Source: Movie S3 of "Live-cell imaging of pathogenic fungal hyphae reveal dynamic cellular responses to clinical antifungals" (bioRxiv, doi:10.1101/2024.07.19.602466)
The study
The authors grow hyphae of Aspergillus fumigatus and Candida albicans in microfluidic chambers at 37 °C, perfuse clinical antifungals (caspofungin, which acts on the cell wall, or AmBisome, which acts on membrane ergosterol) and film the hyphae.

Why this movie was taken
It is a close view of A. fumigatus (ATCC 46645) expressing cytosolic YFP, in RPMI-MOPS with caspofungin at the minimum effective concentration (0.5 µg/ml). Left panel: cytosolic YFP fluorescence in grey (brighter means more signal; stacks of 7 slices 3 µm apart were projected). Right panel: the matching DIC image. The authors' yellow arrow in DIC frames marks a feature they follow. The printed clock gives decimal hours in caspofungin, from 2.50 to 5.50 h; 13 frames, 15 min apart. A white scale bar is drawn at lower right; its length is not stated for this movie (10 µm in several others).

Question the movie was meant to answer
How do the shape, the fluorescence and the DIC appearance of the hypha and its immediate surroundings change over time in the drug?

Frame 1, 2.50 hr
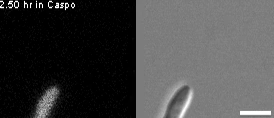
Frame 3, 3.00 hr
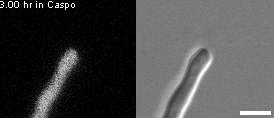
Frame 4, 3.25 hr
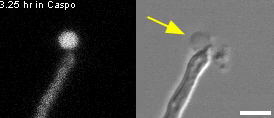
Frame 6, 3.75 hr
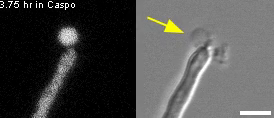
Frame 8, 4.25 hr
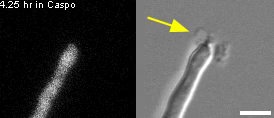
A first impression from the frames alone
One rupture leaves two different products: a smooth YFP-filled sphere and a granular YFP-negative clump. Frames: at 3.25 h a round body with bright YFP and weak, smooth DIC contrast sits ahead of the tip, while a coarse, high-contrast clump without detectable YFP lies to one side. Inference: the rupture probably had two phases, first an unsealed jet that lost its soluble YFP and left organelles or debris, then a slower membrane-bound bleb that closed. Separate breaches, or sorting of organelle-rich from organelle-poor cytoplasm, could give the same result. If bursting has a lytic phase and a sealed phase, the switch between them may decide whether the hypha survives. The notes describe both bodies but not what their coexistence implies.

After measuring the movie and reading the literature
Bursting fungal tip leaves debris and separate bubble
When a drug-weakened Aspergillus tip bursts, it can leave both a grainy clump that has lost nearly all its fluorescent protein and a smooth bubble that holds it for tens of minutes; in one of four such bubbles that could be measured, the bubble went on growing and filling after the clump was complete.

What cannot be settled comes first. Whether the two products leave in sequence needs imaging at seconds with a membrane dye; these frames are 15 min apart. The one usable test, growth of the bubble after the clump is complete, is positive in 1 of 4 measurable bodies and negative in 3.

Caspofungin weakens growing Aspergillus tips until they burst. Here one tip bursts between 3.00 and 3.25 h and two bodies appear. One is a smooth sphere with YFP 181, twice the 83 left in the apical hypha. The other is a coarse clump at the side, strong in DIC (SD 21 against 8 in the sphere and 3 in background), with at most 1-2% of the sphere's YFP; frame 4 alone has a weak excess. The observation is confirmed, and debris with a YFP body recurs at 3 of 4 burst tips in Movie S2 and at three tips in Movie 1.

One S2 hypha is informative. At 3.00 h its clump is already at its largest and has under 0.5% of pre-burst YFP. A small dim body is already at the tip too, so the start of the two is not separated. The body then enlarges, goes dark at 3.50 h, fills at 3.75 h as the hypha partly refills, and swells at 4.00 h from 22.6 to 31.4 px while the hypha goes dark. Its integrated YFP hardly changes (18,700 to 21,700), then fades; a neighbour keeps its signal. This is a body that retains YFP on its own. The main sphere, S2 hypha b's dot and Movie 1 hypha a's dots are full size when first seen, so release in a single event stays a serious rival.

Spheres that lose YFP leave smooth outlines, not granules, which argues against the clump being a lysed sphere. Membrane, resealing and organelle content are inferred.

A sealed phase deciding survival is not supported: 2 of 4 hyphae with a YFP body recover, and so does the one without. The journal version finds no effect on time to resuscitation, a test of timing among survivors.

The preprint reports the sphere, its cytosol and its loss within 45 min. It does not describe the clump; Figures 1 and 3 show neither body. The nearest paper opened, PMC12884456, adds counts but no clump in the passages read. What is left is modest: the paired YFP-poor clump, and one bleb that fills late. The 2017 lysis paper could not be opened.

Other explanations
1. Both leave in the same event, sorted by content or by two breaches: about 0.4 for the main hypha. For: 3 of 4 measurable bodies are full size in the first post-burst frame, and the fourth is already there in small form. Against: S2 third fills and swells long after its clump is complete. Not excluded.
2. The clump is a second YFP sphere that lysed: about 0.08. Against: spheres that lose YFP leave smooth outlines (main frames 7-8; S2 interior SD about 3 against 15-16 in the clump). Lysis within the first minutes is not excluded.
3. Drifting debris: <0.02. Clumps appear at the burst site in the burst interval at 4 of 4 S2 tips and the main tip, and stay.
4. Optical artefact: <0.02. YFP is a stack projection; shifts are 2-4 px.
5. Sphere is a membrane-less cytosolic aggregate (the authors' word): about 0.1. Against: sharp DIC rim, swelling with near-constant integrated YFP, outline kept after YFP loss. No membrane dye.

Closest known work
PMC12884456 (opened, passages; journal version of the source) is nearest: the same sphere, named APES, in 10 of 33 resuscitated tips, no effect on resuscitation time. Left as new: the YFP-poor granular clump beside it, and one body that fills and swells after the clump is complete. PMC4576100 (opened, passages): caspofungin bursts A. fumigatus tips, some regrow, intrahyphal growth; no extruded bodies there. PMC11069582 (opened, passages): lysis contained by septal plugging. PMC13321839 (opened, passages): chitin and tip lysis; no extruded bodies. PMC10999429 (not opened, abstract): protoplasts released through laser-cut hyphal walls, so a membrane-bound body leaving a wall hole is a known kind. PMC8262946 (not opened, abstract): tips rupture in narrow channels. Moreno-Velásquez 2017, the main paper on caspofungin tip lysis, was not available: a real gap.

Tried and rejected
Survival switch: no support (2 of 4 with a body recover, 1 of 1 without). Late growth as a general rule: seen in 1 of 4, narrowed accordingly. Lysed second sphere: disfavoured. YFP in clump: at most 1-2% of the sphere, weak excesses reported. Discarded measurements: clump ROI of a check (hyphal glow, regrowing tip); background ROIs near the label 'a' and in a check (SD about 40); S2 hypha b clump ROI; in a check the DIC circle fit (locked on the wall), top-hypha dots, Movie 1 hypha b (saturated before the burst), and third-hypha values where the frame edge was picked (frames 12, 13, 19, 20). C. albicans: unresolved.

